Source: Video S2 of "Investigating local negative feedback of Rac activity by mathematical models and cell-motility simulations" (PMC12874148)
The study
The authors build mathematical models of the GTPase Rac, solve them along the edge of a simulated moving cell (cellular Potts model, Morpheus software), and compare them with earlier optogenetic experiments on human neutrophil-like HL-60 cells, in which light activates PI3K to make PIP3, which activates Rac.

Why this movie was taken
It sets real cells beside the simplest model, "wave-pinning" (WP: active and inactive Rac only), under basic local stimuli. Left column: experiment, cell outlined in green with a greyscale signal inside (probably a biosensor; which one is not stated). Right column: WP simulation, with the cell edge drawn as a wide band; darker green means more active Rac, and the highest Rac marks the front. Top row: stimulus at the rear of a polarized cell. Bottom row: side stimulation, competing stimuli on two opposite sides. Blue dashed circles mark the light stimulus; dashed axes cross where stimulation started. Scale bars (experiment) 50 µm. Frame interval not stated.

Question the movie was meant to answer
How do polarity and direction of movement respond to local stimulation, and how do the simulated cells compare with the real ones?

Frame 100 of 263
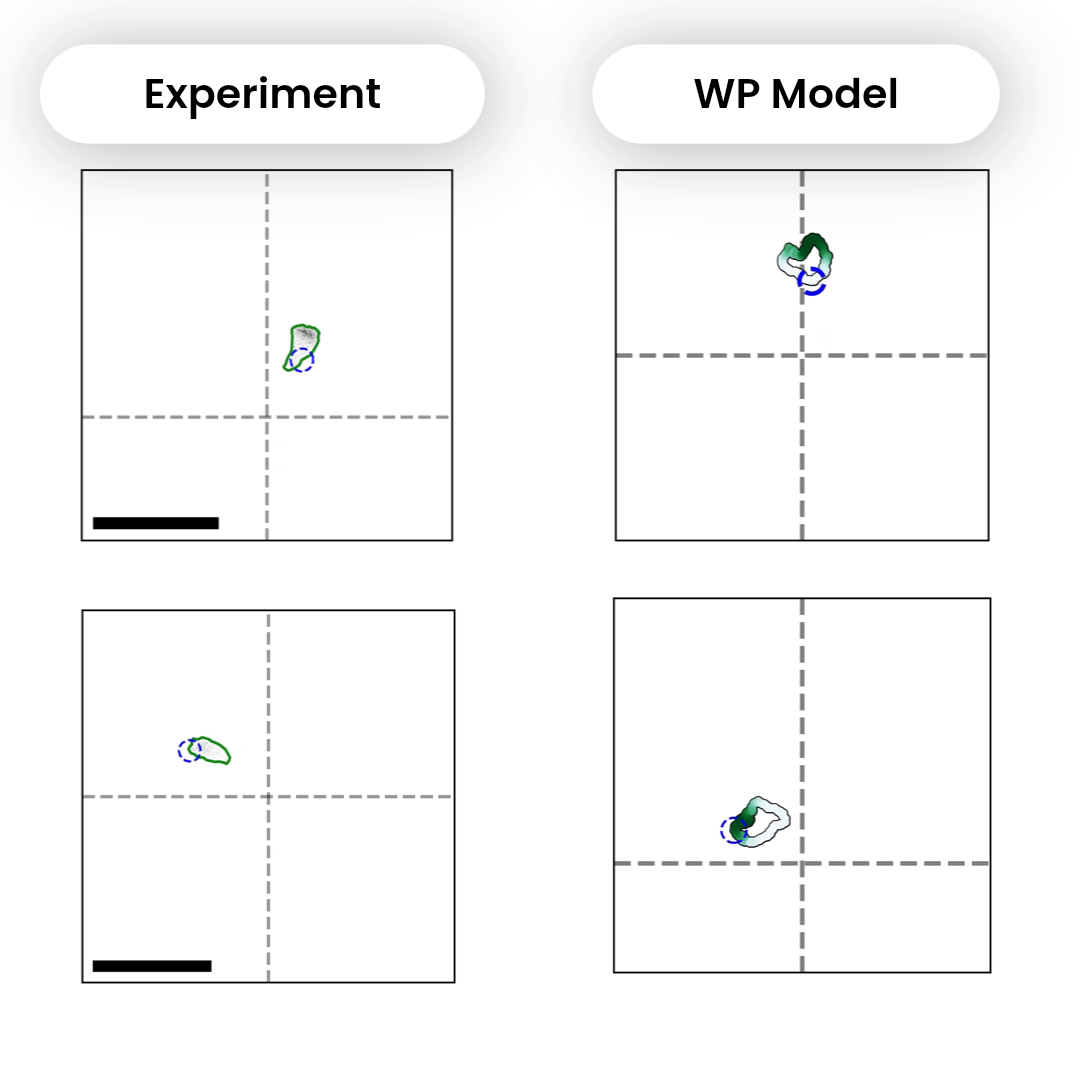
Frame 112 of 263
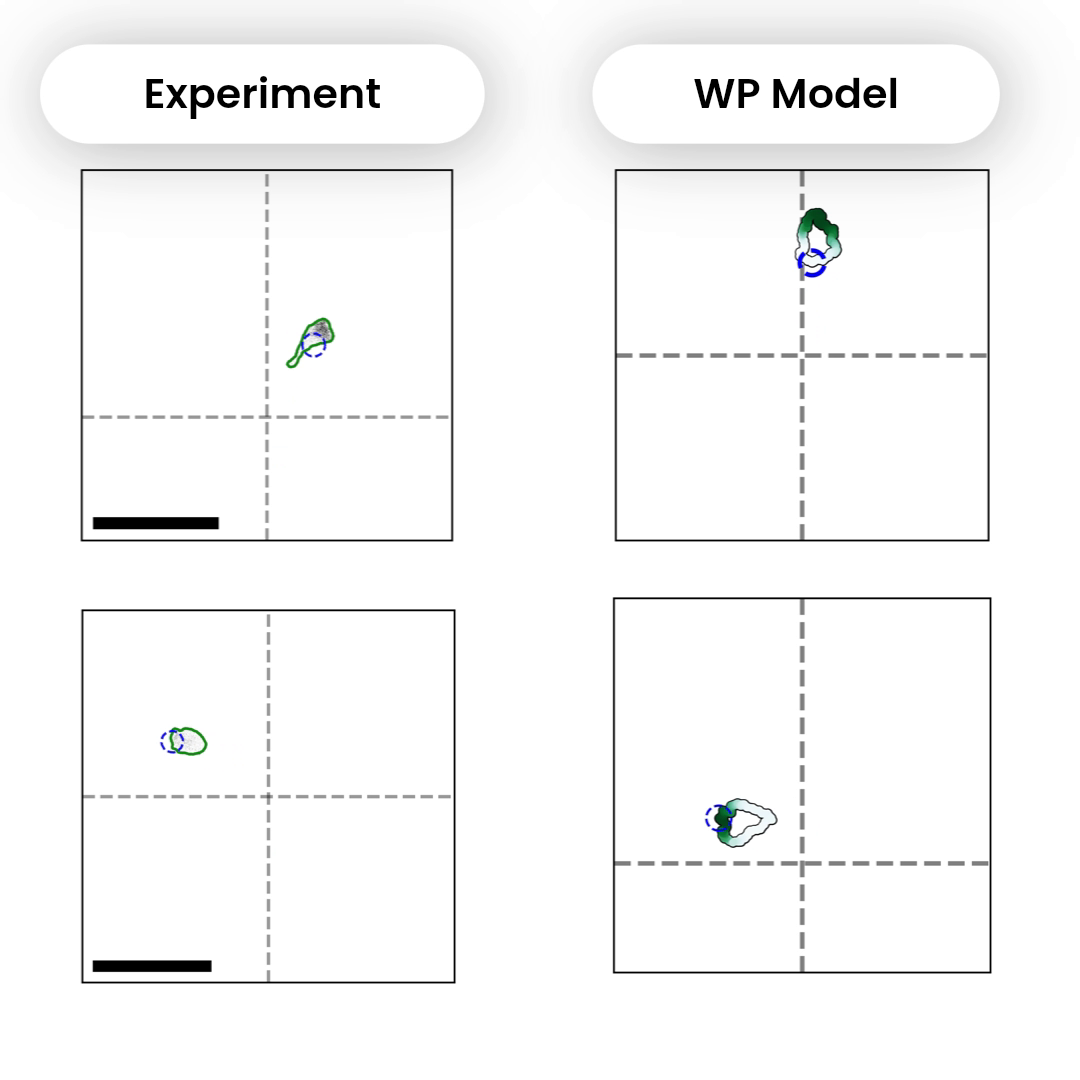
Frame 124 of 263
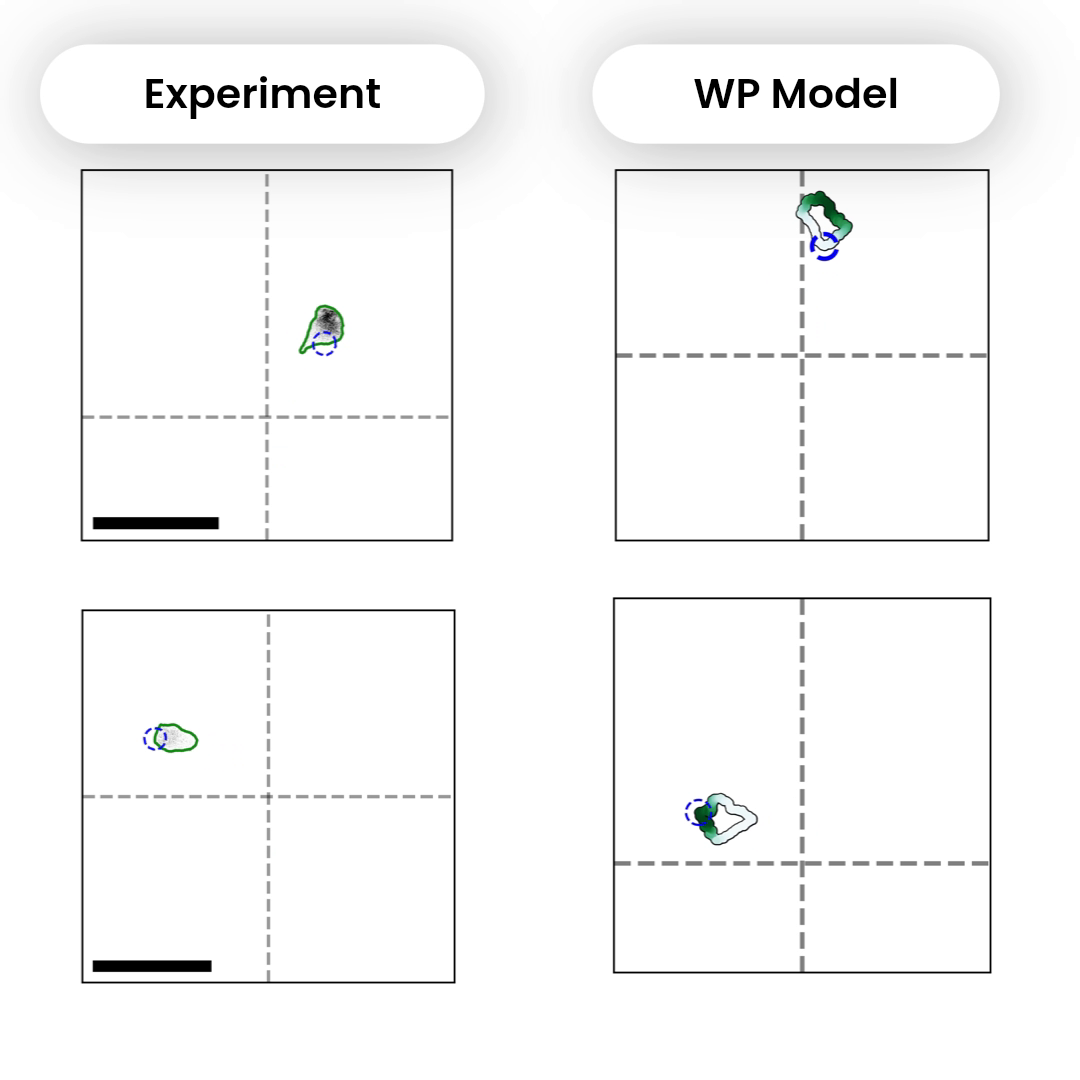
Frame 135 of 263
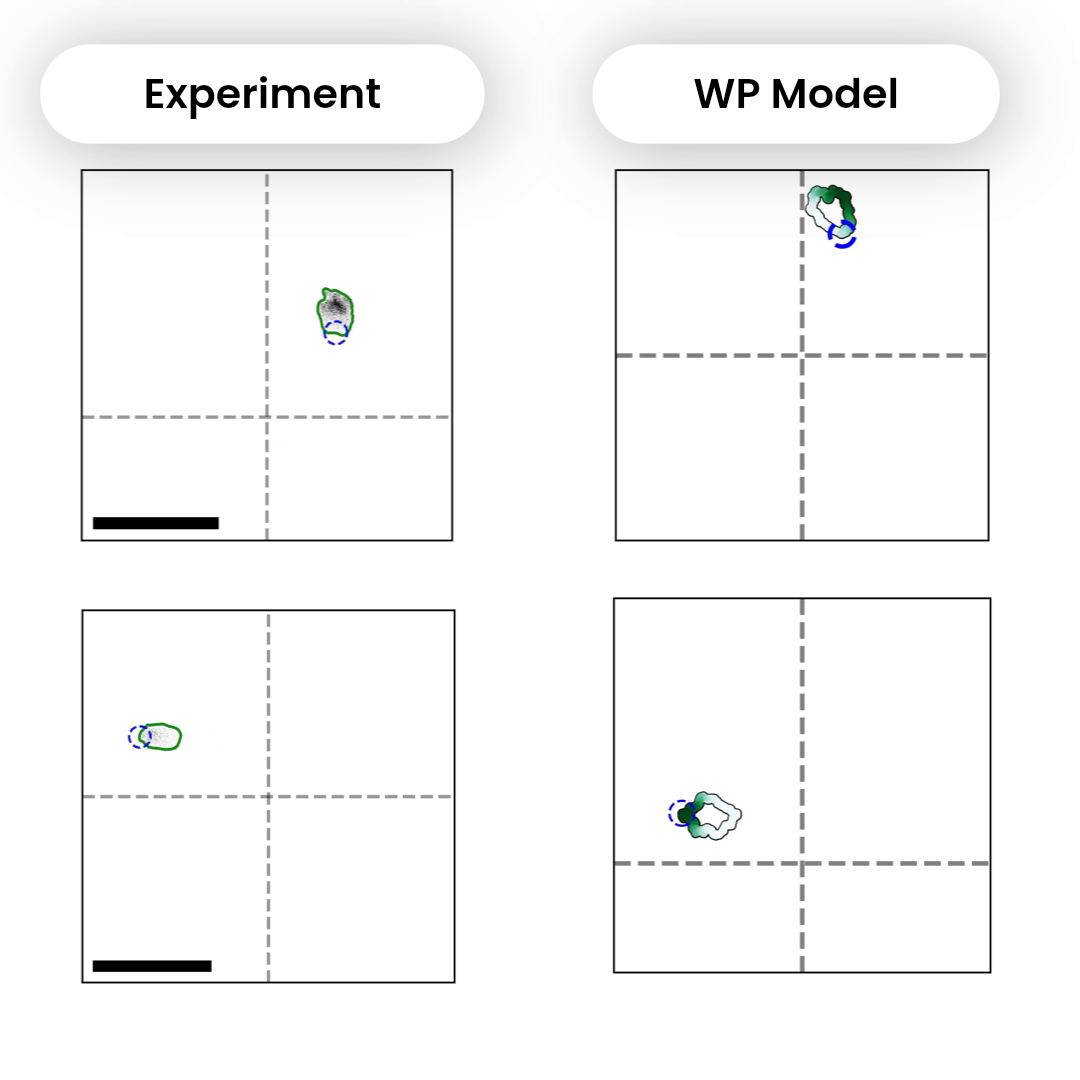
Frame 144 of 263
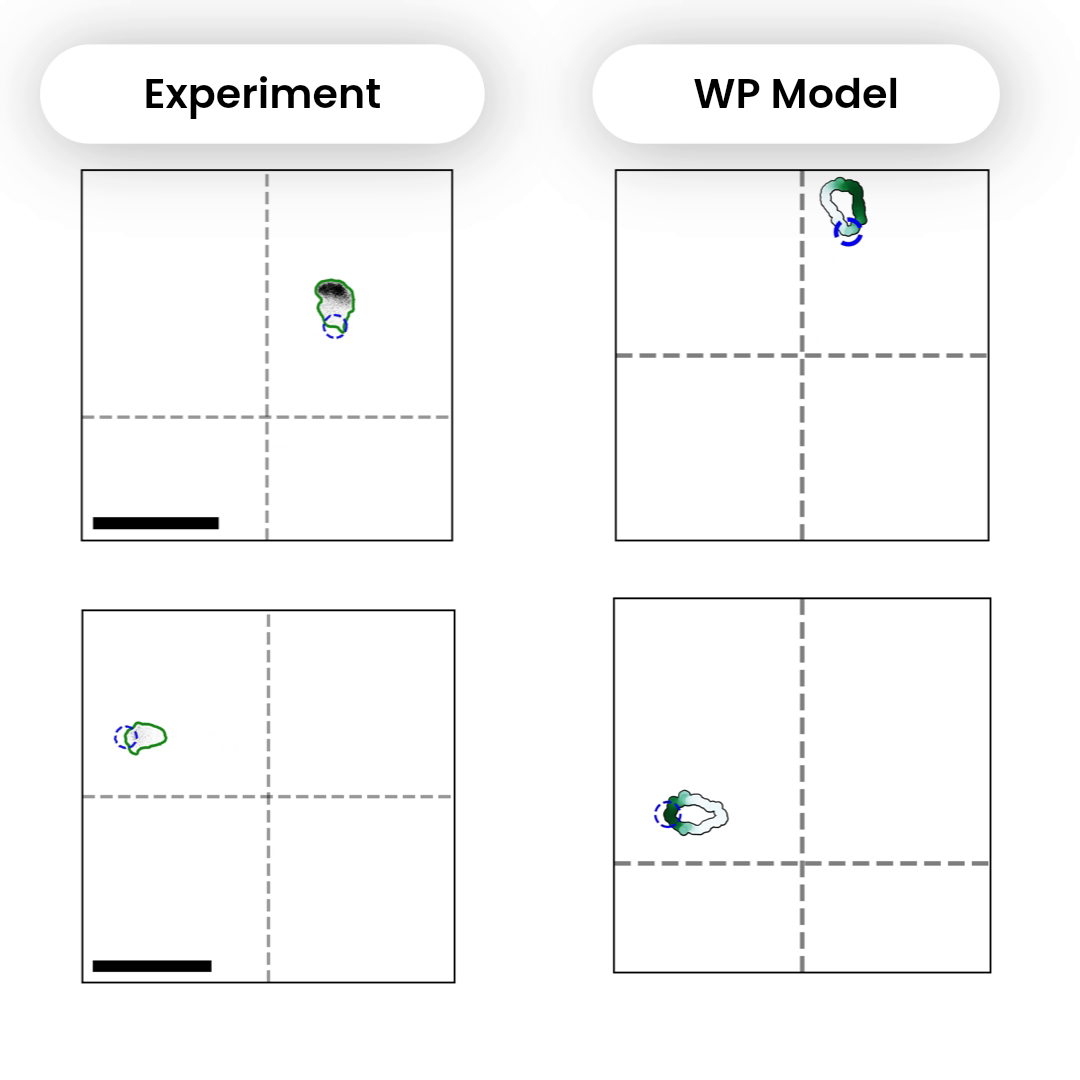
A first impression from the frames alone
The HL-60 cell reverses the long way round, turning through the direction straight away from the light. Seen: around frames 88-124 the cell veers well to one side of its original course (roughly 50 degrees by rough centroid estimate), with its stretched tail on the opposite side. The light then falls on the rear flank nearer its new heading, so the shorter turn would continue that way. Instead it straightens (124-166), passing through the heading directly opposite the light. It then veers to the other side (166-176), goes sideways (186-217) and finally turns into the light (238-262). The heading appears to rotate one way for about 200 degrees in total. Inference: the turn may have begun near frame 112 as a persistent, one-handed rotation that light merely captured at the end. This weakens the idea that any front that drifts sideways is captured by the lit flank, because the first sideways drift was not. Polarized neutrophil-like cells are reported to have an intrinsic left-right bias, so handed turning is conceivable. Random wandering is the simpler alternative.

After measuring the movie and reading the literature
Rear-lit cell U-turns the long way round
One neutrophil-like cell lit from behind first drifted to the right, then swung back through straight ahead and made its U-turn to the left, turning about 225 degrees instead of about 120; why it took the longer way cannot be settled from one cell.

One rear-lit HL-60 cell, the only real one in this movie, reversed the long way round. After the light came on it drifted right, reaching 57-58 degrees from its original course at frames 108-113. The light stayed below the cell, so the shorter turn, under 120 degrees, was to the right. The cell instead swung back through straight ahead by frame 145, to the left by frame 187 and into the light by frame 251, about 225 degrees in all. The sensor angle followed, and removing the tail made no difference. So the observation is confirmed.

The cause is not settled. The decisive test, arc choice against veer size across the original lit and unlit tracks, could not be run. In the Fig. 6 tracks I count by eye about 11 completed U-turns, of which 1 takes the long way. It is this cell: my track, mirrored, lies 0.9-4.3 um from it at seven points. The movie and the track plot are therefore left-right mirrored, and absolute handedness cannot be read. About 8 of the 11 turn the other way (p = 0.23), so handedness is not supported, though a weak bias is not excluded.

Was the turn a steady spin? It paused twice, facing away from the light (frames 145-159) and sideways (191-210). On smoothing, 29 of 31 steps go left, but only 24 of 33 raw steps do. Was it chance? Memoryless wandering with this cell's step size rarely turns as far as the cell did before the light lay to its side (2-4% of runs); correlated wandering does so in 13-55%. With about 17 cells plotted, one such path is not surprising, but this cell alone does not show that chance suffices.

My preferred reading, about 55%, is that light at the rear steers weakly, as the original study reports, so the cell's own front decided the side. The change of direction came as footprint and signal collapsed and recovered (frames 99-122), which suggests a front rebuilt upwards. Against this, other signal dips changed nothing, and the front stalled with light about 80 degrees to its side. The reader is right that the first sideways drift was not captured; whether a lit flank nearer the front would have captured it is untested.

The simulation beside this cell veers and finishes on the same side, and Fig. 6 shows no obvious long-way simulated track. Fig. S3 tracks are too faint to judge. The paper plots this path without discussing it. This is a measured single case of a known behaviour, of modest interest.

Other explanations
1. Persistent intrinsic one-way turning from about f110, captured by light at the end (about 20%). For: 29/31 smoothed steps left; memoryless wandering rarely produces this. Against: two dwells; only 24/33 raw steps left; the opposite turning trend, +2.4 deg per time point, before.
2. Turn-back from memory or a local inhibitor at the former front or lit flank (about 15%). For: the paper's model class; alternating turns known in other crawling cells. Against: no inhibitor measured; alternation explains the return to 0 but not the continued turn to -86.
3. Population handedness (about 3%). Against: about 8 of 11 U-turns in Fig. 6 go the other way to this cell, p = 0.23; side-lit cells split evenly. The count is by eye and small, so a weak bias is not excluded.
4. Artefact of tail, outline or display (about 2%). Against: core, centroid and sensor agree; the published track has the same shape, mirrored, within 0.9-4.3 um.
The remainder (about 5%) is unknown causes such as contact or substrate.

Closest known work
Nearest: PMC10553818 (Town & Weiner 2023; passages opened). Same assay and probably the source of this cell: 17 rear-lit tracks, U-turn or depolarization, insensitive backs, slower reorientation. Its S2 figure could not be opened. What is left as new: the measured long arc in this one cell and its coincidence with a footprint collapse; neither was discussed in the passages read.
PMC8595366 (opened): HL-60 rear refractory through myosin II; says neutrophils often steer the old front in a U-turn. Channels allow no arc choice.
PMC3110194 (opened): microglia tend to turn opposite to their previous turn; no stimulus.
PMC3310873 and PMC2668753 (abstracts only): alternating turns or ordered pseudopods in Dictyostelium.
HL-60 left-right bias: paper not in the open collection, from memory only.

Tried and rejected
First tracking clipped the panel top and broke the outline in some frames; redone and checked on overlays, sensor angle from a check. Tail artefact rejected by core tracking. The orange Fig. 6 track first looked like a second example; rejected, it is this cell mirrored. My earlier claim that chance wandering is sufficient is withdrawn: the null test supports it only if turning is correlated. Handedness not supported by the track count. HL-60 chirality searches found nothing on neutrophils. A script failed on syntax.

